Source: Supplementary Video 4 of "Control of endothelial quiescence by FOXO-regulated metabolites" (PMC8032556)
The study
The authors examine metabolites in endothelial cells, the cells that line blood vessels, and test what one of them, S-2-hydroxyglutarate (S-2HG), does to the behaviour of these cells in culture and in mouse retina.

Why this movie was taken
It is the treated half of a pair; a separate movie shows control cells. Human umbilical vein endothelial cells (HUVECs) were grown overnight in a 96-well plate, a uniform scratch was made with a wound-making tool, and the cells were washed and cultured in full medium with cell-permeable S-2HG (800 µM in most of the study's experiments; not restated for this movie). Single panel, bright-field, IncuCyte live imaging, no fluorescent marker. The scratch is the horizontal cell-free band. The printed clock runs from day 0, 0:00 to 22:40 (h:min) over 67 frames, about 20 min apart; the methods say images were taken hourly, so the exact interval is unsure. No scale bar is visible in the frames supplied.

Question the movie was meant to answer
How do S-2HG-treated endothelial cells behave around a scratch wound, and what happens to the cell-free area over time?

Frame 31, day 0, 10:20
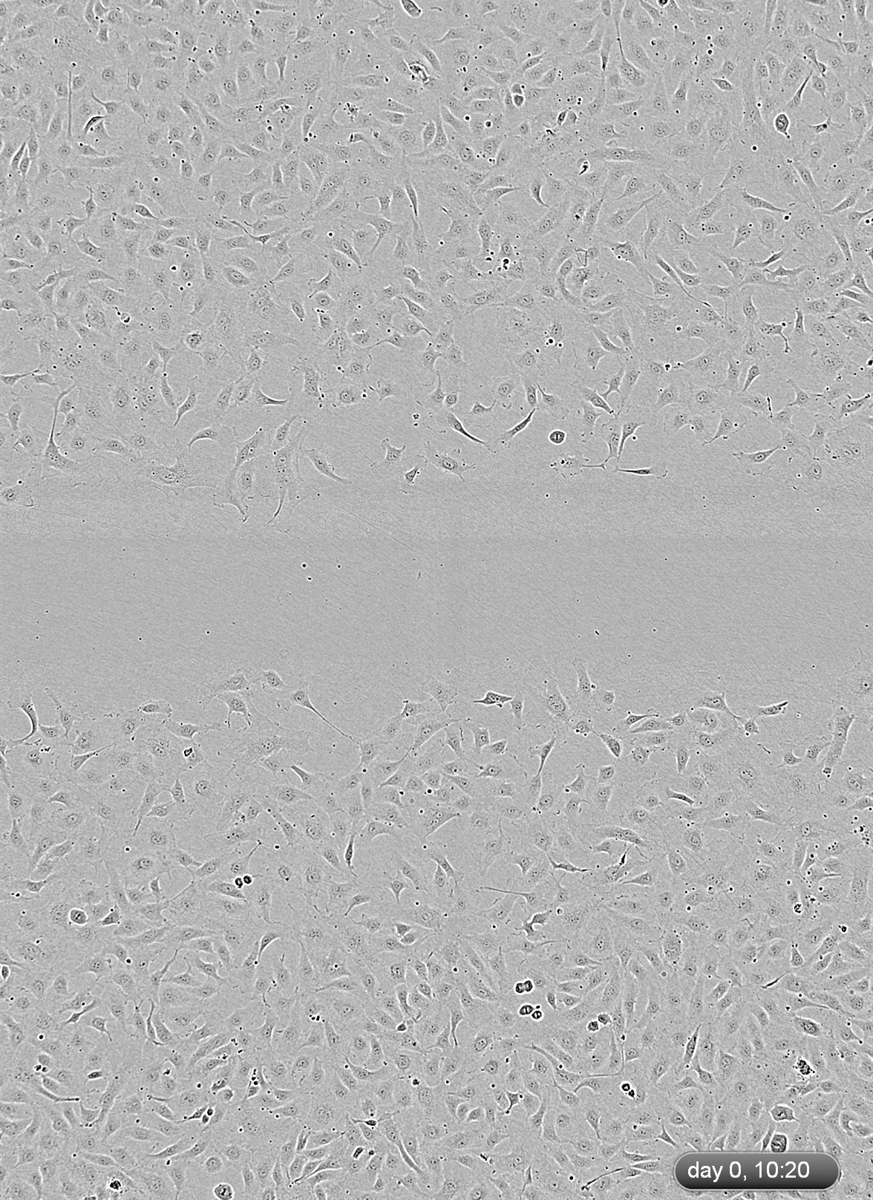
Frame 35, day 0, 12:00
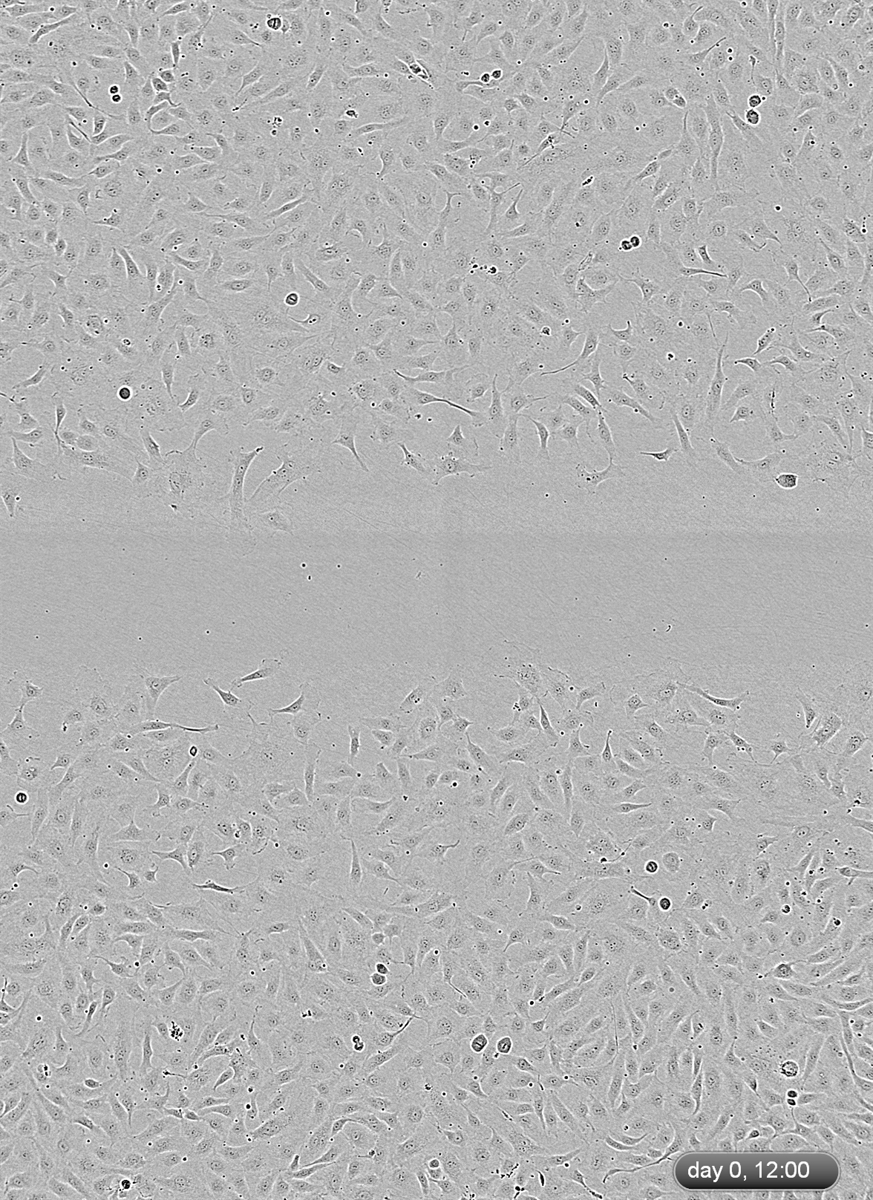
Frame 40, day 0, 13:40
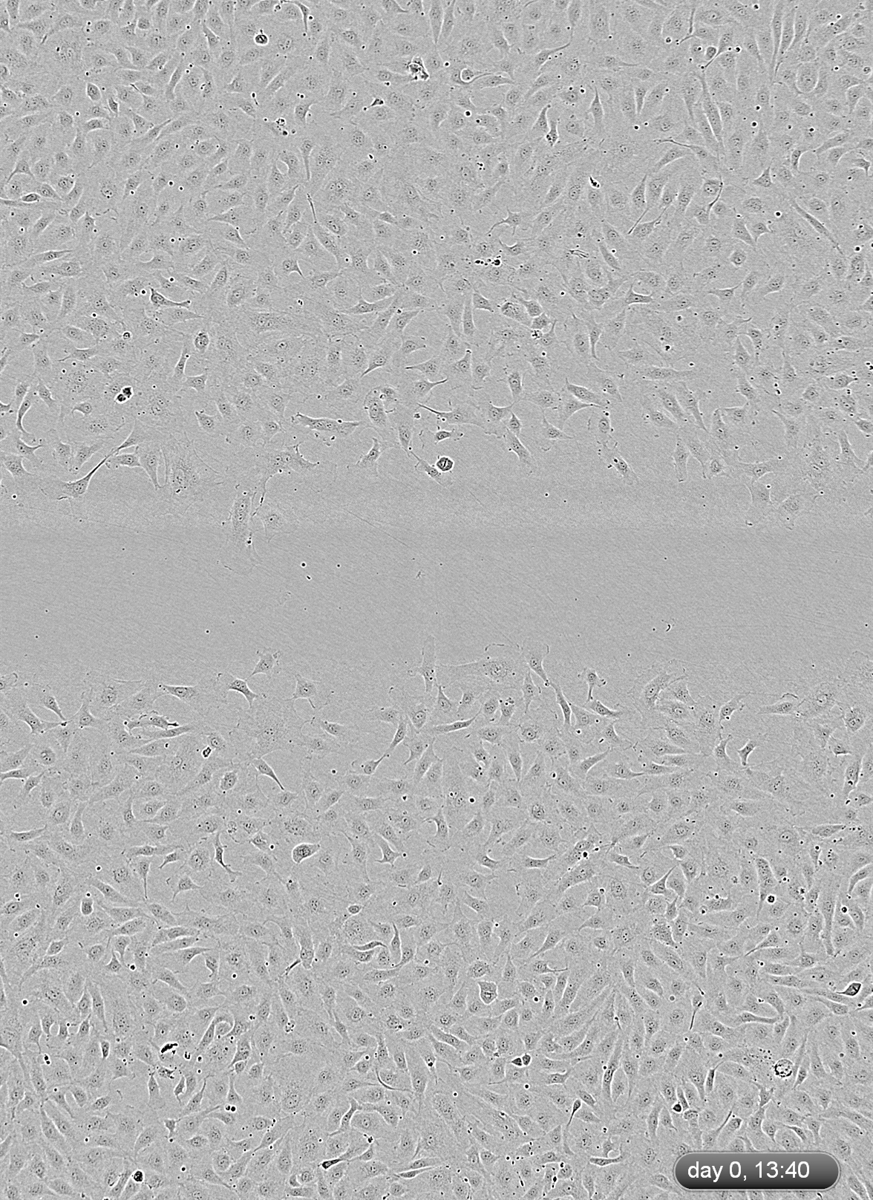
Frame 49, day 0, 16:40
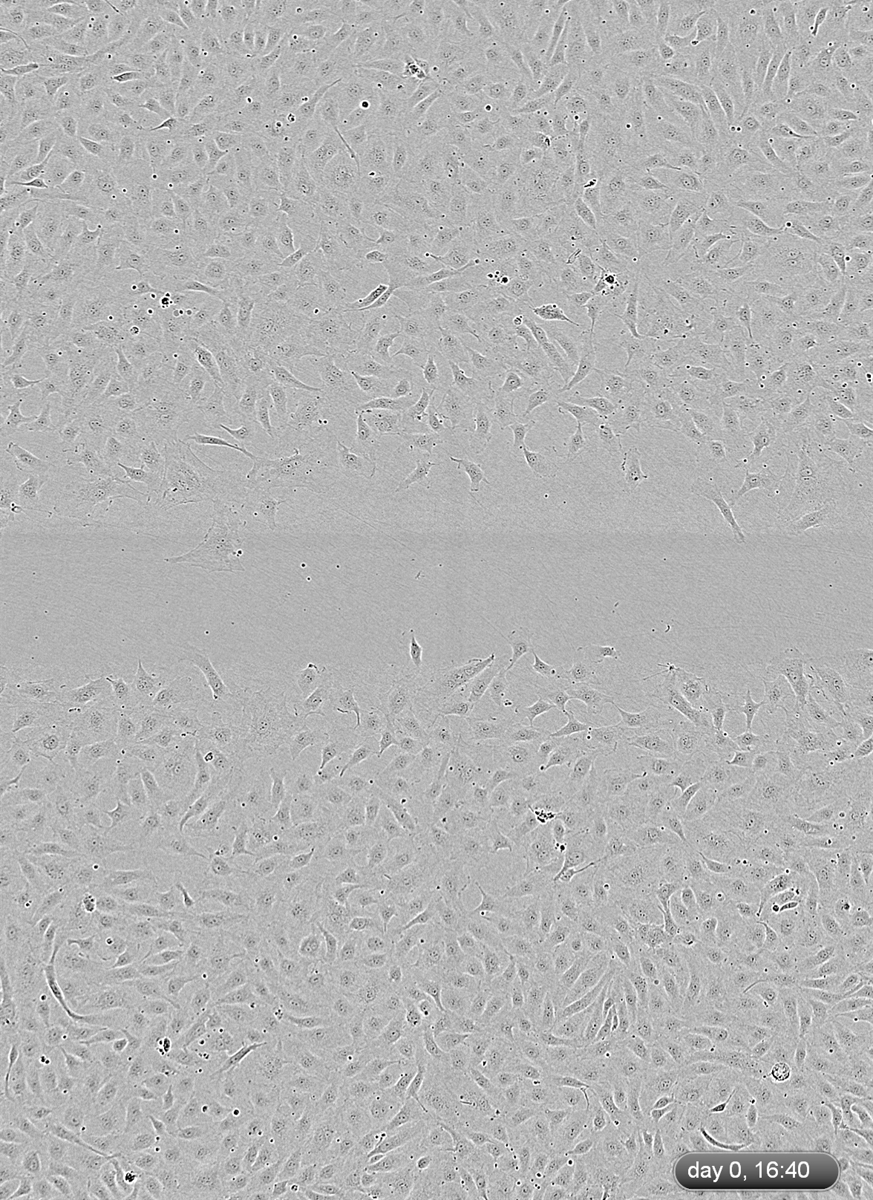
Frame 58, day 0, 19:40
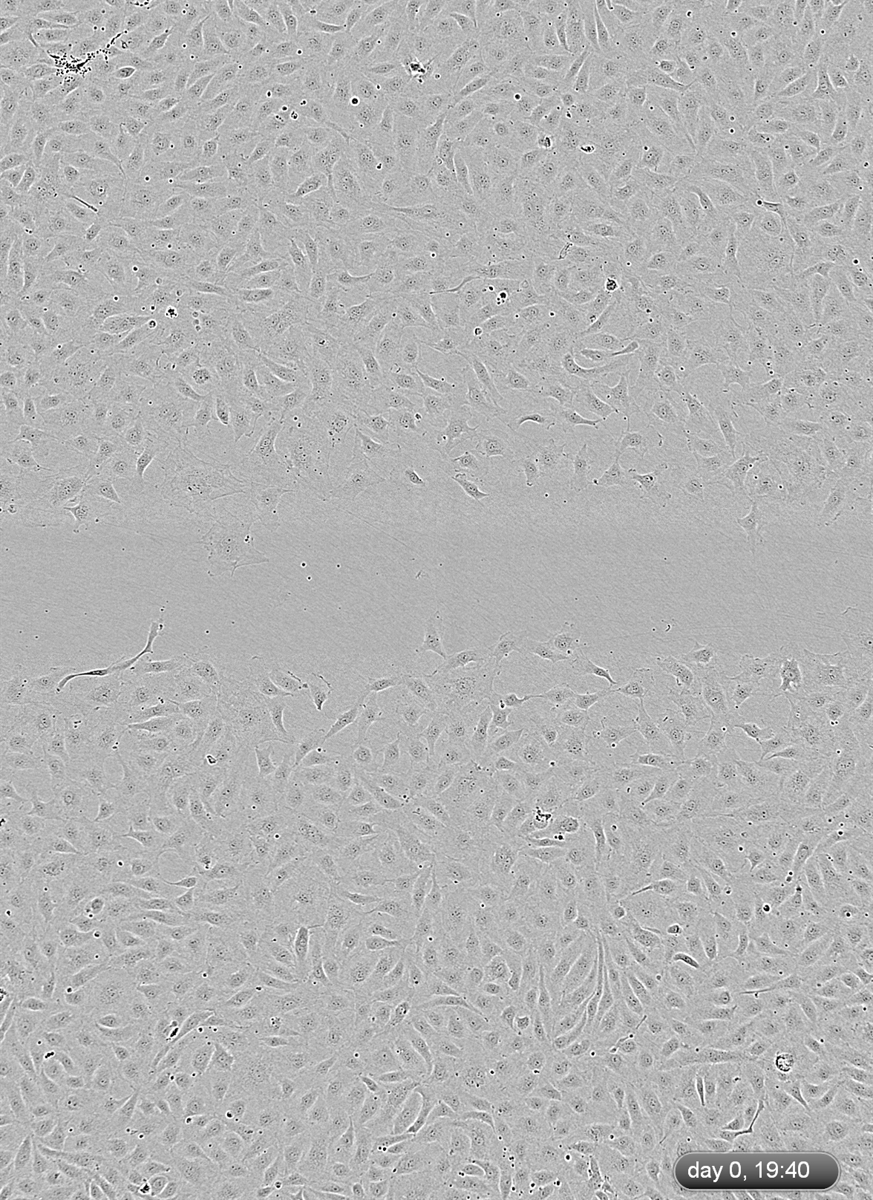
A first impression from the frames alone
Mitosis stops after a lag of about 11-13 h, as expected if cells are blocked before S phase and those past the block finish dividing. Frames: rounded and paired cells are frequent to about 11:00 (frame 33), down to about three by 13:00, and almost absent by 16:40. The last divisions still separate and re-spread. Established: cells past G1/S need many hours for S and G2, whereas a block at G2/M entry would cut mitosis within a few hours. Inference: the lag itself points to a G1/S (or early S) block acting soon after S-2HG addition, rather than a G2 or spindle block. A slow-onset block later in the cycle, or exhaustion of a partly synchronous wave after overnight plating, remains possible. By the notes, the paired control keeps dividing, which argues against crowding alone.

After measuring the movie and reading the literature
Divisions stop, but late-cycle cells may not finish
In one well of blood-vessel cells given S-2HG, division carries on for about 12-14 hours and then almost stops while untreated cells continue, and in the authors' separate cell-cycle movie many treated cells that had already begun copying their DNA break up or switch back as one nucleus instead of dividing.

What cannot be tested comes first: the scratch well has no cell-cycle reporter, DNA-content or death measurement, and there is one released FUCCI well per condition. The phase in which the scratch cells stop, and why, is therefore inferred.

The observation is confirmed. A classifier trained on shuffled hand labels found 237 division events in the first 30 treated frames and 7 in the last 25; the control gave 280 and 229. Treated division falls from about 10-11 h, is down to a few an hour at 12.7-14.3 h and is near zero afterwards. Contrast is steady and the dividing control is the more crowded well. Against a simple reading, the control also dips to about half at 10-14 h, so a partly synchronous wave probably sharpens the treated fall. It does not explain why treated cells never recover.

The interpretation is half supported. In the FUCCI movies, new S entries number four in treated cells, all by 4 h, against 74 in the control over 48 h. That fits an early block before S phase, although the control pauses too, at about 9-16 h, and then resumes. The lag alone would not show this, because a delayed G2 block gives the same curve.

The other half, that later cells finish dividing, fails in the FUCCI well. Of 31 treated green tracks ending at 8-44 h, 28 last at least 12 h, against 4 of 87 control tracks. In shuffled, unlabelled scoring, 16 of 31 fragment, 8 lose green as a single red nucleus, 1 looks mitotic and 6 are unclear; of 33 control ends, none fragment, 12 look mitotic and 21 are unclear. I had seen the treated strips before, so this is only partly blind. Automatic tests were weaker: irregular shape in 14/31 against 16/87, and two daughters in 2/31 against 7/87. Treated ends before 8 h were not scored.

For the scratch well the question stays open. The G2/M cells still present at 48 h in the paper's flow data suggest that some never divide. The number of scratch divisions and the lack of an evident death wave fit normal completion. The paper's blots show no apoptosis, and its mean FUCCI curve levels well above this movie, so Video 2 may be an extreme or stressed well.

The paper reports and plots the G0/G1 arrest but not mitosis timing or S/G2 fates. The nearest known behaviour is undivided exit from S/G2 after CDK4/6 or mitogen loss (PMC10338338). Deciding test: EdU pulse at addition in reporter-free cells, then DNA content, phospho-H3 and cleaved caspase at 12-24 h.

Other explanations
1. Pure early G1/S block, all later cells finish (reader's reading). For: S entry ends by 4 h; the lag is near S+G2+M (established range); 289 scratch events per about 1,000 cell-like peaks; normal-looking late divisions. Against: 16/31 fragmenting and 8/31 undivided in FUCCI, 28/31 long dwell, remaining 4N cells at 48 h. The lag alone cannot decide. About 45% for the scratch well; about 10% for the FUCCI well.
2. Slow-onset later block only. For: same lag. Against: no S entry after 4 h in FUCCI. About 10%.
3. Exhaustion of a partly synchronous wave. For: control division dips to about half at 10-14 h and control S entries pause at about 9-16 h. Against: control recovers (229 late events), treated does not (7). About 5% alone; likely contributor to the sharpness.
4. Crowding. Against: the control is denser (1,598 against 1,395 cell-like peaks) yet divides. About 2%.
5. Detector or focus artefact. Against: checks. About 1%.
6. Light or reporter stress combined with S-2HG causing the FUCCI deaths. For: one lentiviral, fluorescently imaged well; blots without the reporter show no caspase-3/PARP cleavage (Fig. 2f). Against: 0/33 control ends fragment, although one or two fragmenting control nuclei occur elsewhere. Not excluded, about 30%.

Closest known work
PMC10338338 (opened in passages): nearest known. After loss of mitogen signalling or CDK4/6 activity, S/G2 cells that do not reach mitosis in time exit to a G0-like 4N state undivided (exit clock about 15 h, mitosis clock about 11 h, MCF-10A). Same: undivided loss of the S/G2 state. Left as new: S-2HG as trigger in HUVECs, and the fragmentation of about half of the scored tracks.
PMC8032556 (source, opened): same arrest by FUCCI and flow; no mitosis timing in the scratch, no S/G2 fates described in the passages read, no apoptosis by blot.
PMC12316910 (abstract only): G2 DNA damage gives mitosis bypass and tetraploid G1 arrest.
PMC7618115 and PMC12306753 (openings only): S/L-2HG in T cells and germline, different question.
Searches returned no paper on S-2HG stalling or killing S/G2 endothelial cells; only openly licensed titles and abstracts were searched.

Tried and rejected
FUCCI tracking with a 28 px gate broke tracks and seemed to show S entry to about 16 h; filmstrips showed mostly re-found bright cells, so a 50 px gate and dim-start test replaced it. One FUCCI script returned nothing, redone. An automatic >=3-piece fragment counter found 2/31 treated and 0/87 control, missing fragmentation plain by eye. A solidity test separates only modestly (14/31 against 16/87; 5/31 against 4/87 for >=2 frames), since mitotic swelling is also irregular; a tracking-free count gave 22 irregular green objects treated against 11 control over 48 h. A two-daughter test was insensitive in control (7/87). Fates were therefore rescored shuffled and unlabelled. Unclassified dark-blob counts are swamped by thin cells and debris late in the control.

